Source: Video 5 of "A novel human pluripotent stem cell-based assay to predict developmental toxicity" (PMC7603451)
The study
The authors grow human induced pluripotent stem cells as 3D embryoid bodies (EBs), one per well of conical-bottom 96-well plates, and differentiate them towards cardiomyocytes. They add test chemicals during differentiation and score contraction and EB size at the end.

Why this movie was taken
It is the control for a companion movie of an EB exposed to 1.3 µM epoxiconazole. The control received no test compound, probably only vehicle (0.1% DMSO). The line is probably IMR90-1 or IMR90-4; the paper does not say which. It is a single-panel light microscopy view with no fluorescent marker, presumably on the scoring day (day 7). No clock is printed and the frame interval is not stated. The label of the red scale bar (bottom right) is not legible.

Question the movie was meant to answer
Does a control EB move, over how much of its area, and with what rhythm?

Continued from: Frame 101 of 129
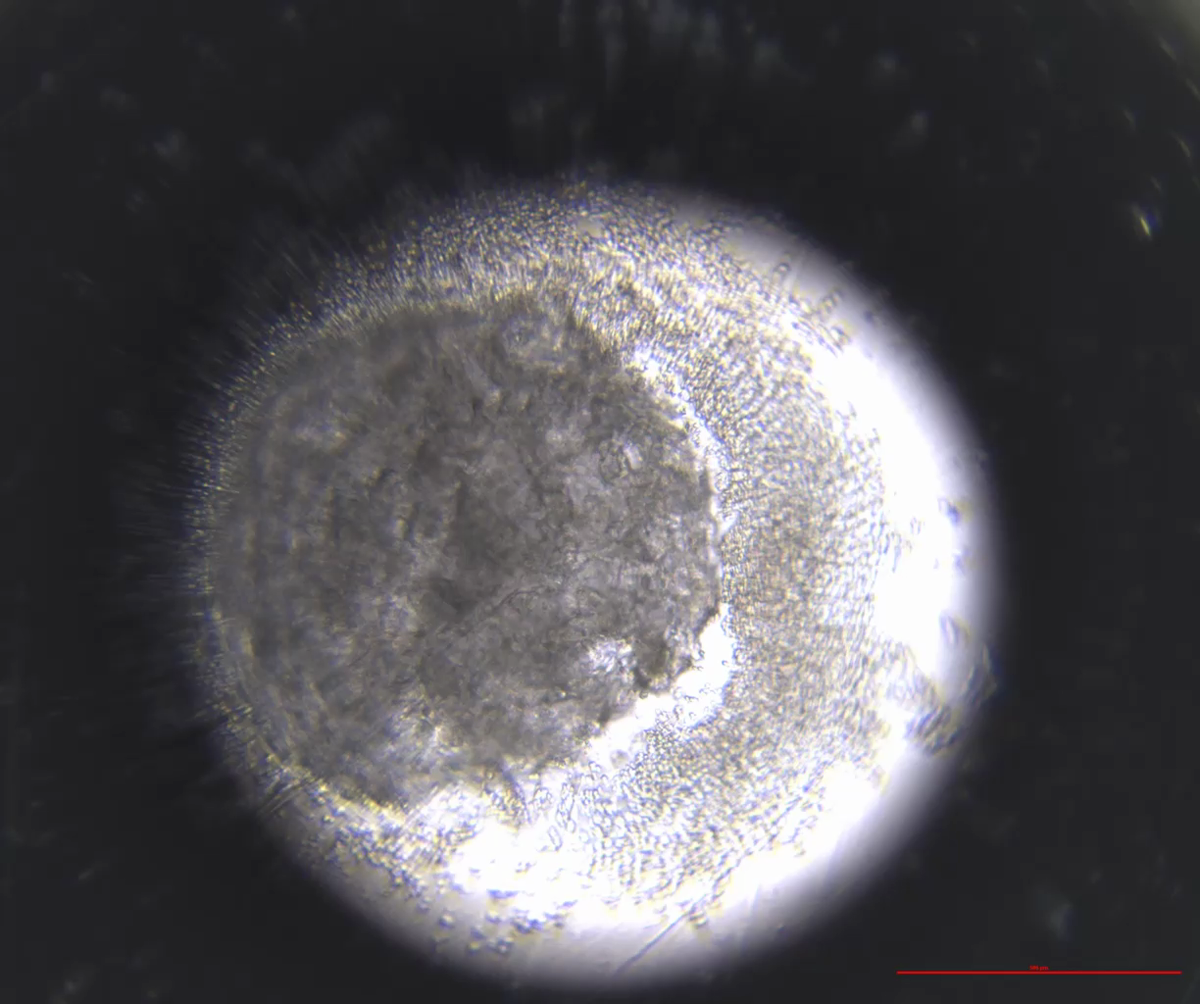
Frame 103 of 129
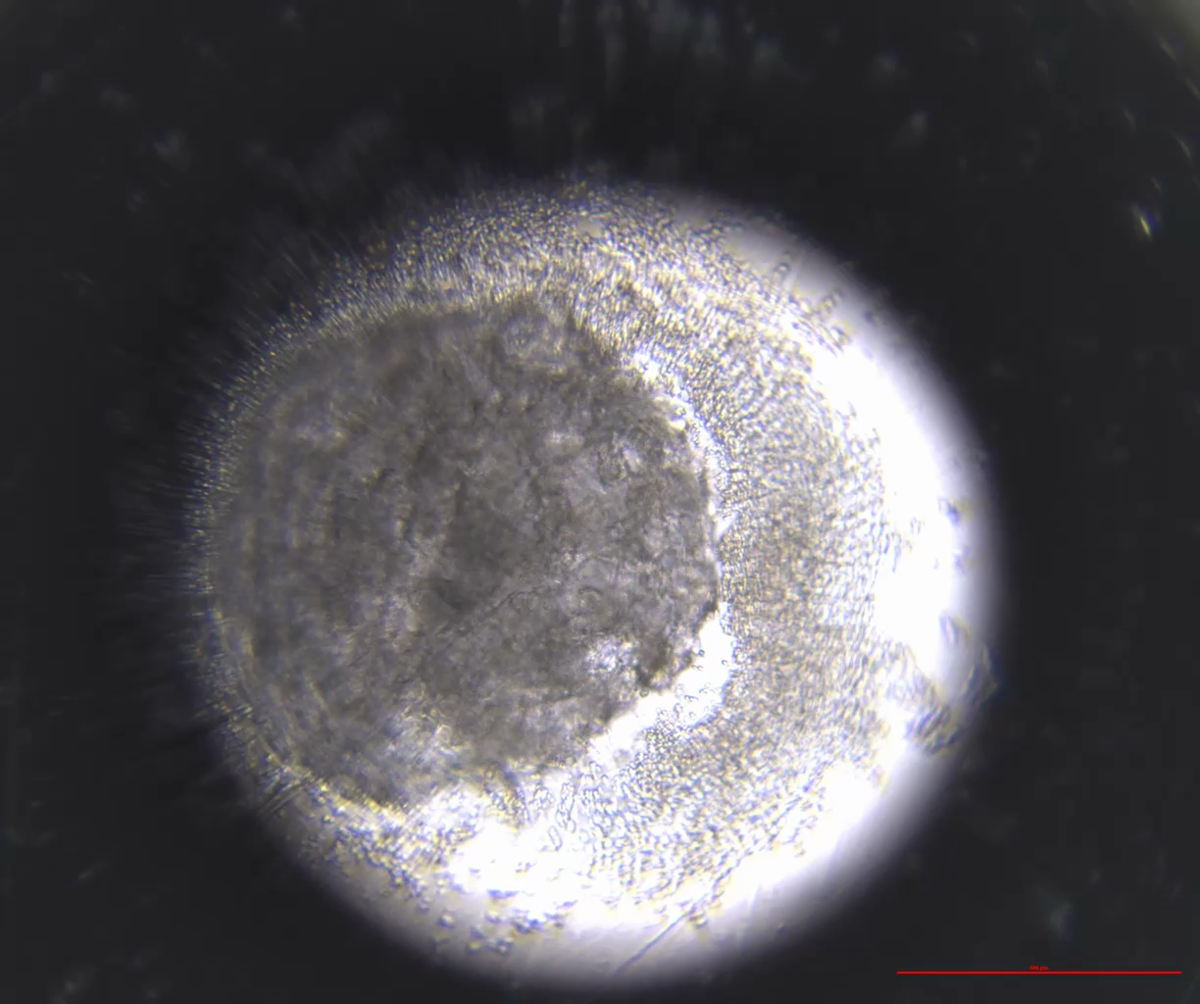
The embryoid body starts its third beat, and its opening shows the order of events most clearly so far. At frame 102 movement is concentrated along the upper free margin beside the ring-like structure and in the tissue near the upper edge, which draw together, while the lower part of the body is almost still. By frame 103 the upper margin is pulled further in, the middle of the margin has slid strongly toward the ring, and the bright patch and cleft are starting to move. The lower wall-side tissue has only begun to follow.

The contraction thus again begins near the upper free margin and travels toward the lower and wall-side tissue. The same starting region in three beats points to a stable site of early activation, although soft surroundings could also make it move first. Excitation passing through coupled cardiomyocytes would give such an order, and so would mechanical drag. The onset comes about 41 to 42 frames after the second, with no beat between, compared with about 33 before that. The pacemaker cells have probably taken longer to reach threshold this time.

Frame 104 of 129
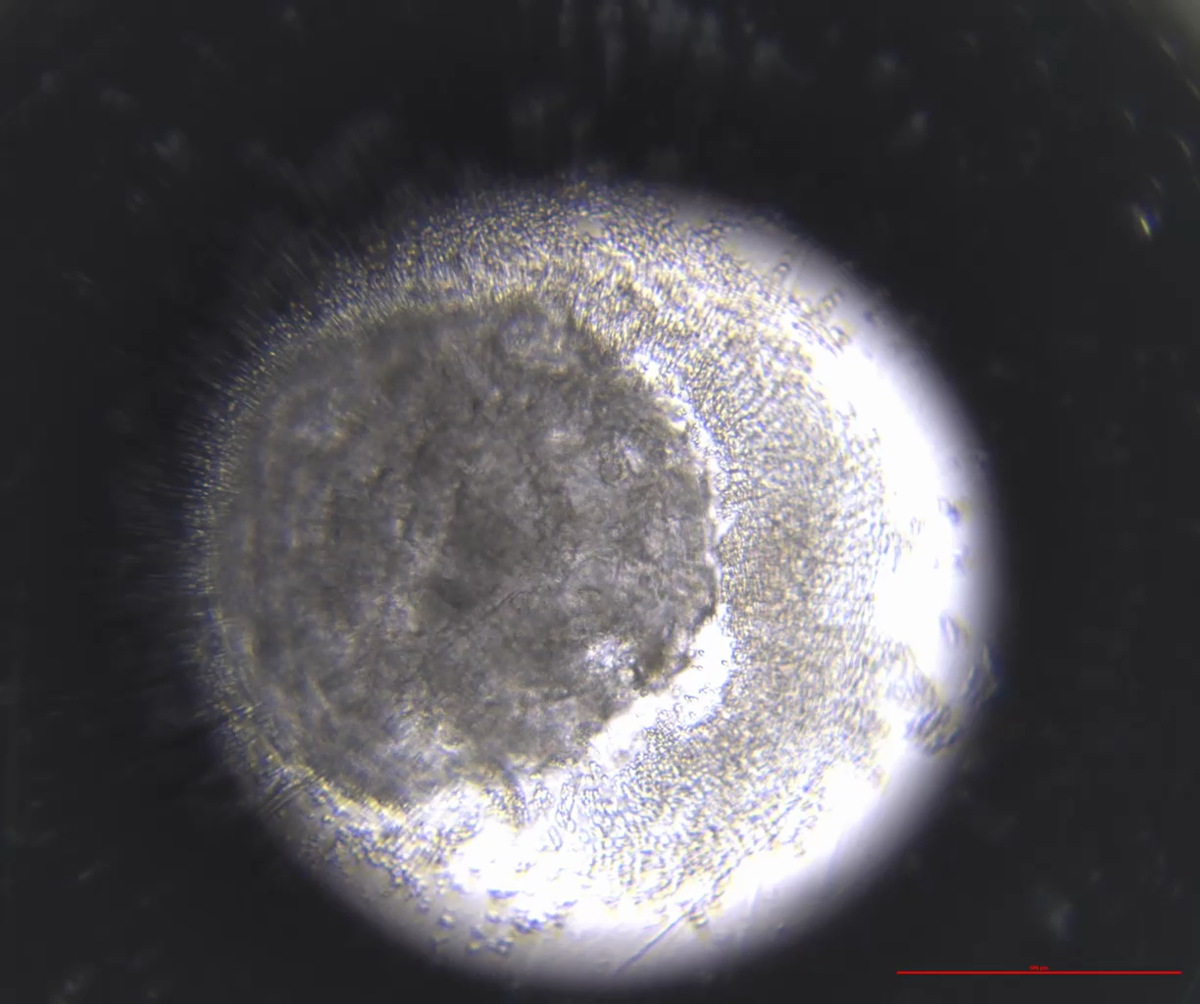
The third contraction now involves the whole embryoid body. The middle of the free margin switches to a clear inward pull, the bright patch moves toward the interior, and the lower tissue on the well-wall side, which had barely started, slides abruptly toward the open side by more than half a per cent of the body's width. Meanwhile the upper margin beside the ring-like structure gives back much of its early inward pull. Displacement in the well-wall half nearly doubles in this one frame.

Late recruitment of the lower and wall-side tissue completes the same order as in the first two beats. Half-maximal movement there follows the upper margin by nearly two frames, compared with a little over one in the second beat. Slower spread after the longest wait could reflect changed conduction between cardiomyocytes, but with so few frames per beat the difference may be a sampling effect. The early region's release while the far side is still pulling fits either its own relaxation or a tug-of-war in which later cells stretch it back.

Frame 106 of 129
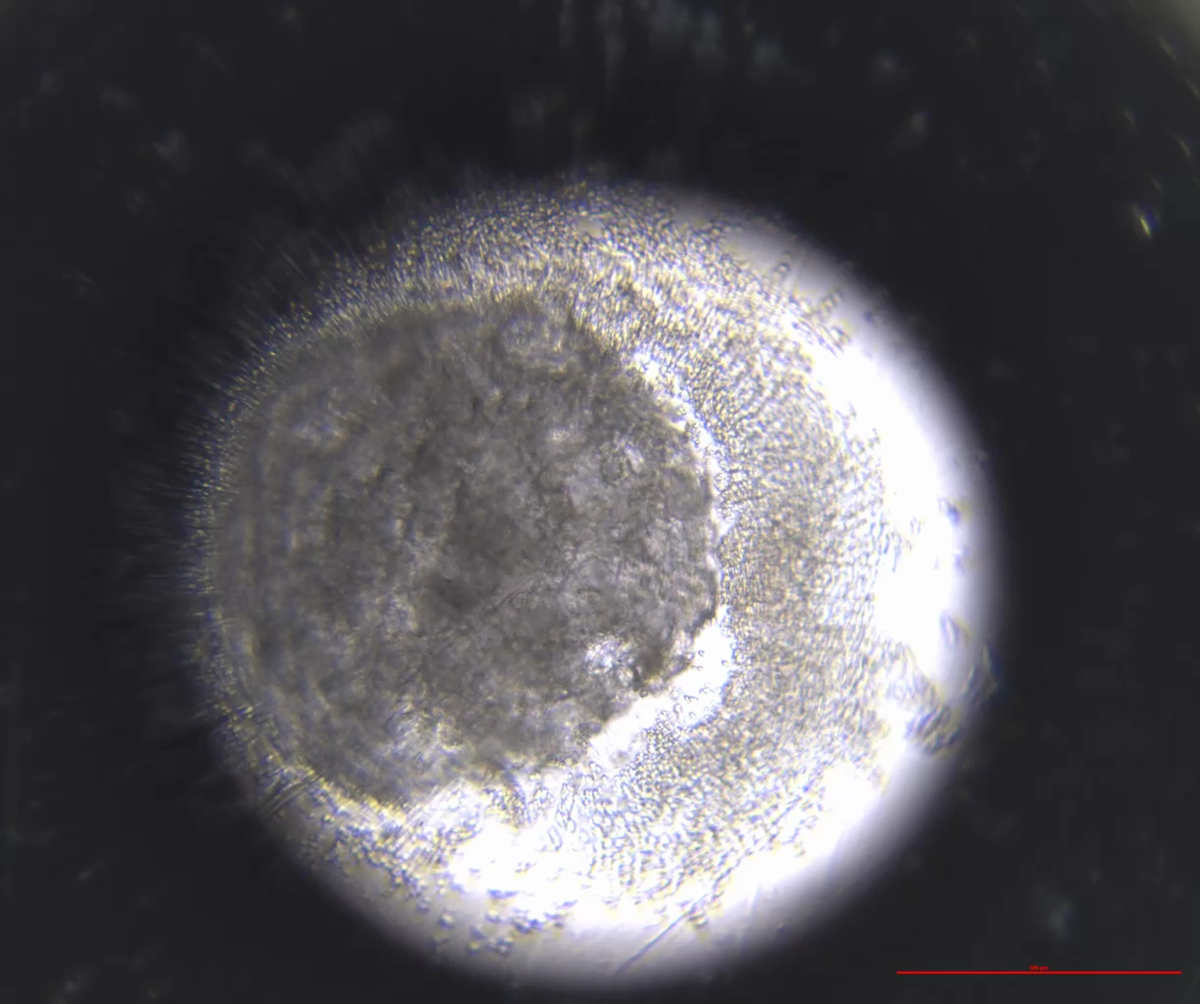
The embryoid body passes through the peak of its third beat and starts to relax. Displacement is greatest at the first step, about four frames after onset, when the lower wall-side tissue is furthest toward the open side and the middle of the free margin is drawn well in. In the next step the wall-side tissue turns back, while the margin holds its inward position and slides along its edge, as it did after the earlier peaks.

The peak again matches the first two within about one per cent, although the wait before this beat was the longest so far. A longer rest therefore did not produce a visibly stronger contraction. In working heart muscle a longer pause can let stores load more calcium and strengthen the next beat; here either the effect is small, or the stiff aggregate hides it. The time between firings thus varies much more than the size of the twitch, which calcium release, its removal and tissue elasticity would largely set.

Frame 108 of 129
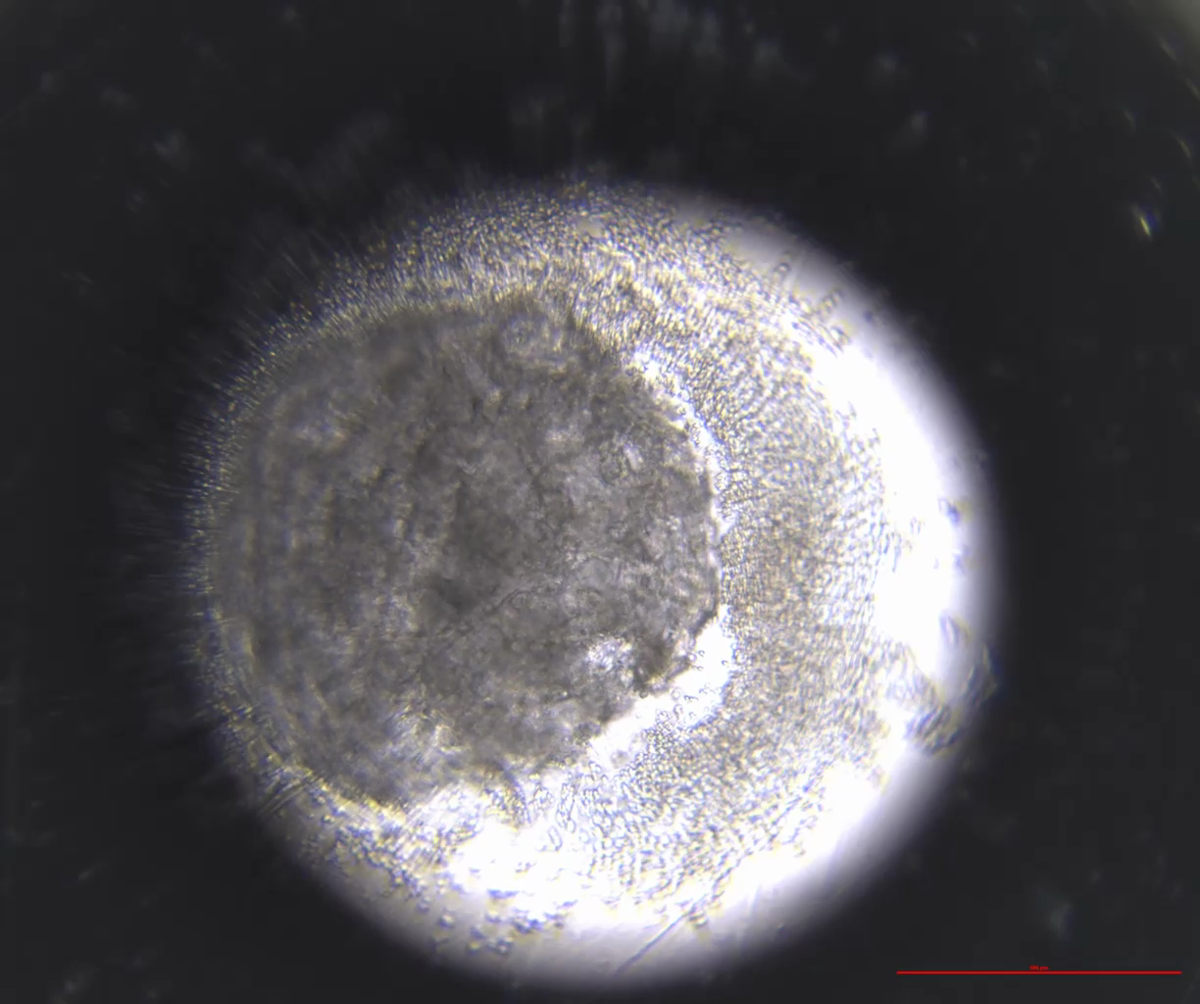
The embryoid body is in the main recoil of its third beat. Over two frames it loses more than half of its remaining displacement. The middle of the free margin eases outward, the bright patch and cleft near the lower margin move back toward their resting places, and the lower wall-side tissue returns with them. Both halves of the body therefore relax together at this stage.

The return is somewhat gentler than the pull, which carried the wall-side tissue most of its way in a single frame. In immature cardiomyocytes generally, relaxation is limited by how fast calcium is pumped back into stores and exported, and calcium handling is often poorly developed, so a slower return is plausible. Viscous drag from passive neighbours and matrix could slow it equally well. The recoil has almost the same course as after the first two beats, even though the preceding wait was longer, so relaxation also seems insensitive to the interval.

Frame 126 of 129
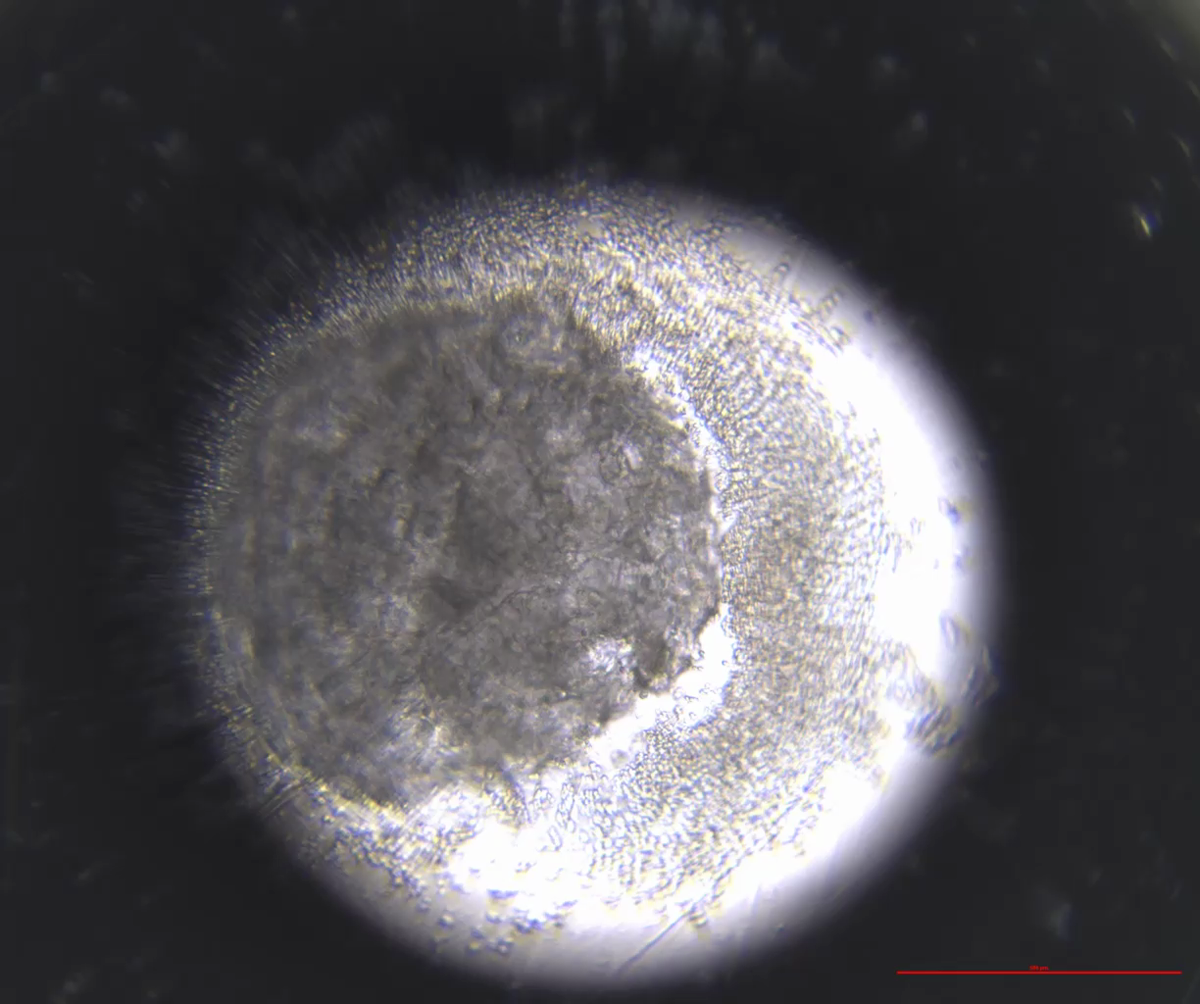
The embryoid body completes its recoil from the third beat and then rests. The free margin, bright patch, cleft and wall-side tissue cover most of the remaining distance in the first few frames and then creep to their resting positions. From about frame 112 the tissue is nearly still, and no pull occurs in any later frame of the interval.

All three complete twitches end in the same quiet shape, so the cardiomyocytes seem to release their tension almost fully each time, with stretched neighbours and matrix probably restoring the tissue's form. Nothing suggests a lasting shift of the body in the well. With waits of about 32, 33 and 42 frames so far, another pull would be expected roughly between frames 133 and 143, but after one interval that departed so clearly from the others this is a weak forecast. The stillness here is not evidence of a missed beat.

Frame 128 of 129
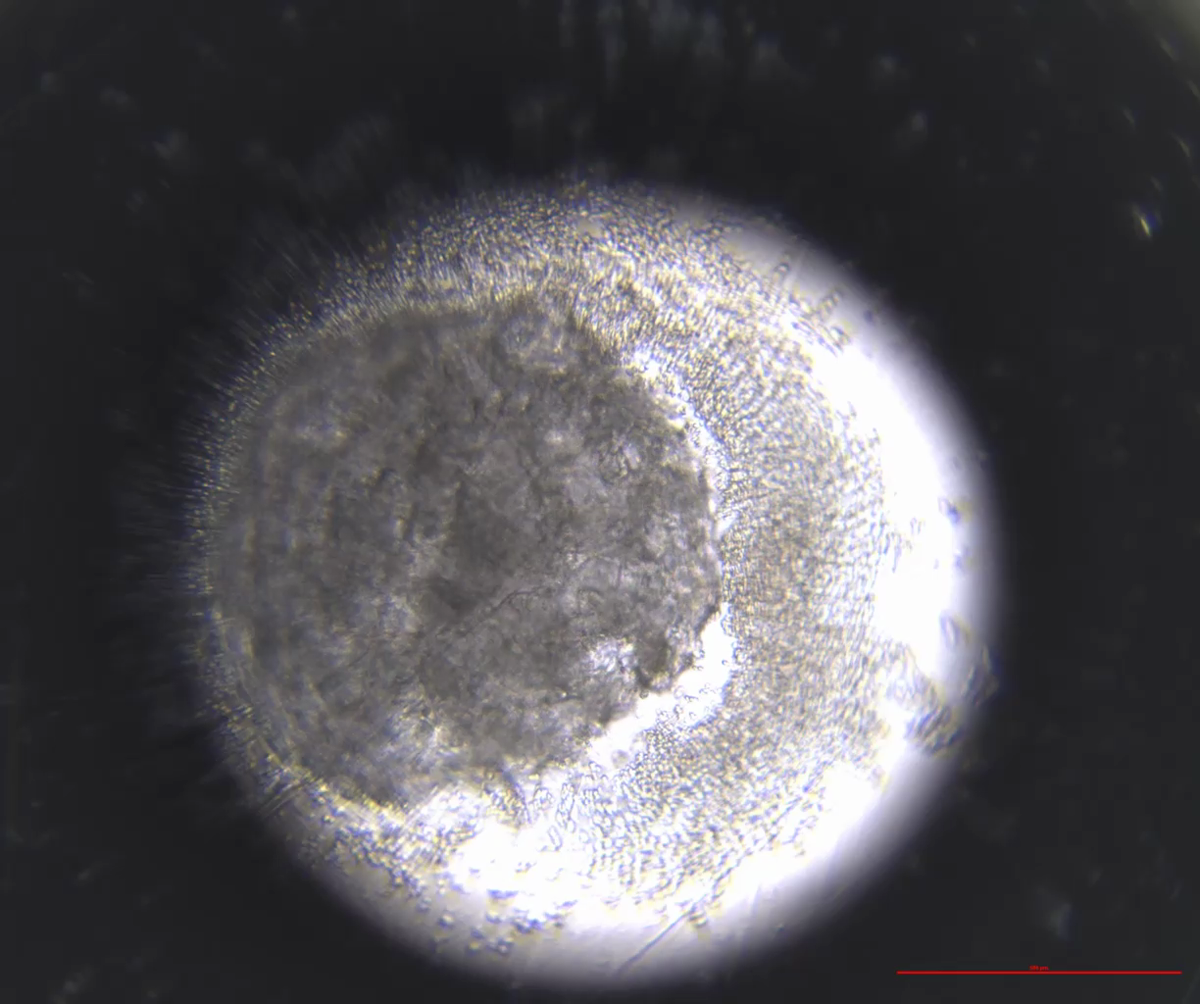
The embryoid body begins a fourth beat. The first step shows at most a faint trace, and by frame 128 the movement is clear. The upper free margin beside the ring-like structure starts to draw inward, the tissue near the upper edge shifts toward it, and the middle of the margin slides toward the ring while bulging slightly outward. The lower tissue on the well-wall side has not yet moved. This is the opening pattern of the earlier beats, so the same region has probably activated first once more.

The forecast of frames 133 to 143 was wrong: this onset comes only about 26 frames after the third. With waits of about 32, 33, 42 and 26 frames, firing is irregular, and no beats lie hidden between these. The shortest wait follows directly on the longest. That could be chance variation in pacemaker depolarisation, or a delayed third beat followed by a fourth that comes back close to the original timing, as would happen if the pacemaker kept time and only its spread to the tissue was late.

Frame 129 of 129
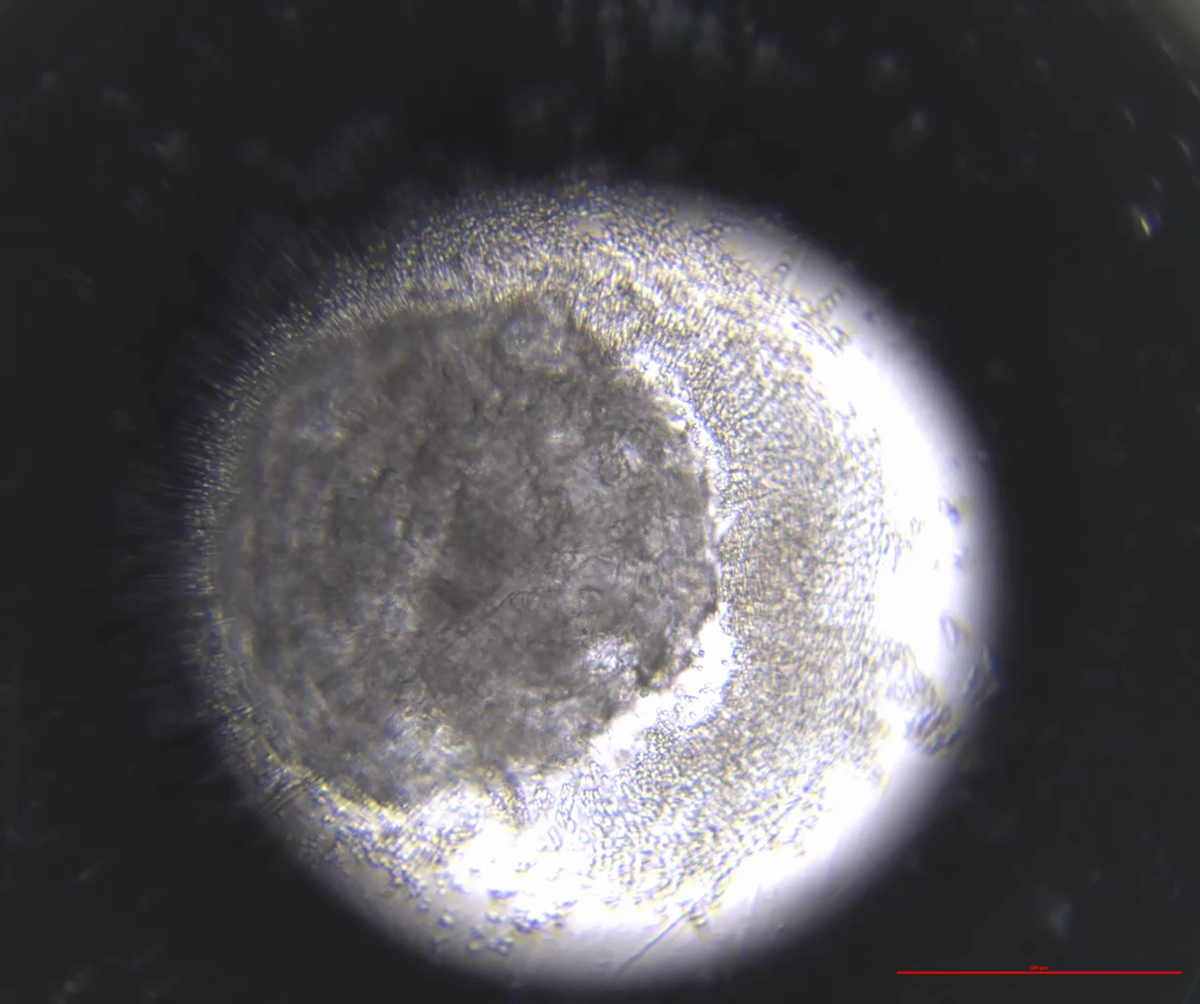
The embryoid body is still shortening in its fourth beat as the recording ends. The upper free margin draws clearly inward, the middle of the margin slides further toward the ring-like structure, the bright patch and cleft follow, and the lower wall-side tissue starts to move toward the open side. Total displacement is about three-quarters of the earlier peaks and rising, so neither the peak nor the recoil is recorded. Cardiomyocytes have probably fired again, with calcium still engaging their sarcomeres.

Overall, the control tissue shows three complete twitches, the tail of one before them and the start of one after. In each complete beat nearly all of the visible body moves, including the half against the well wall, starting near the upper free margin and reaching the wall side one to two frames later. Moving tissue is not necessarily muscle, because passive cells are dragged along. Waits of about 32 (inferred), 33, 42 and 26 frames describe irregular firing of a highly repeatable twitch. No rate follows without the frame interval.

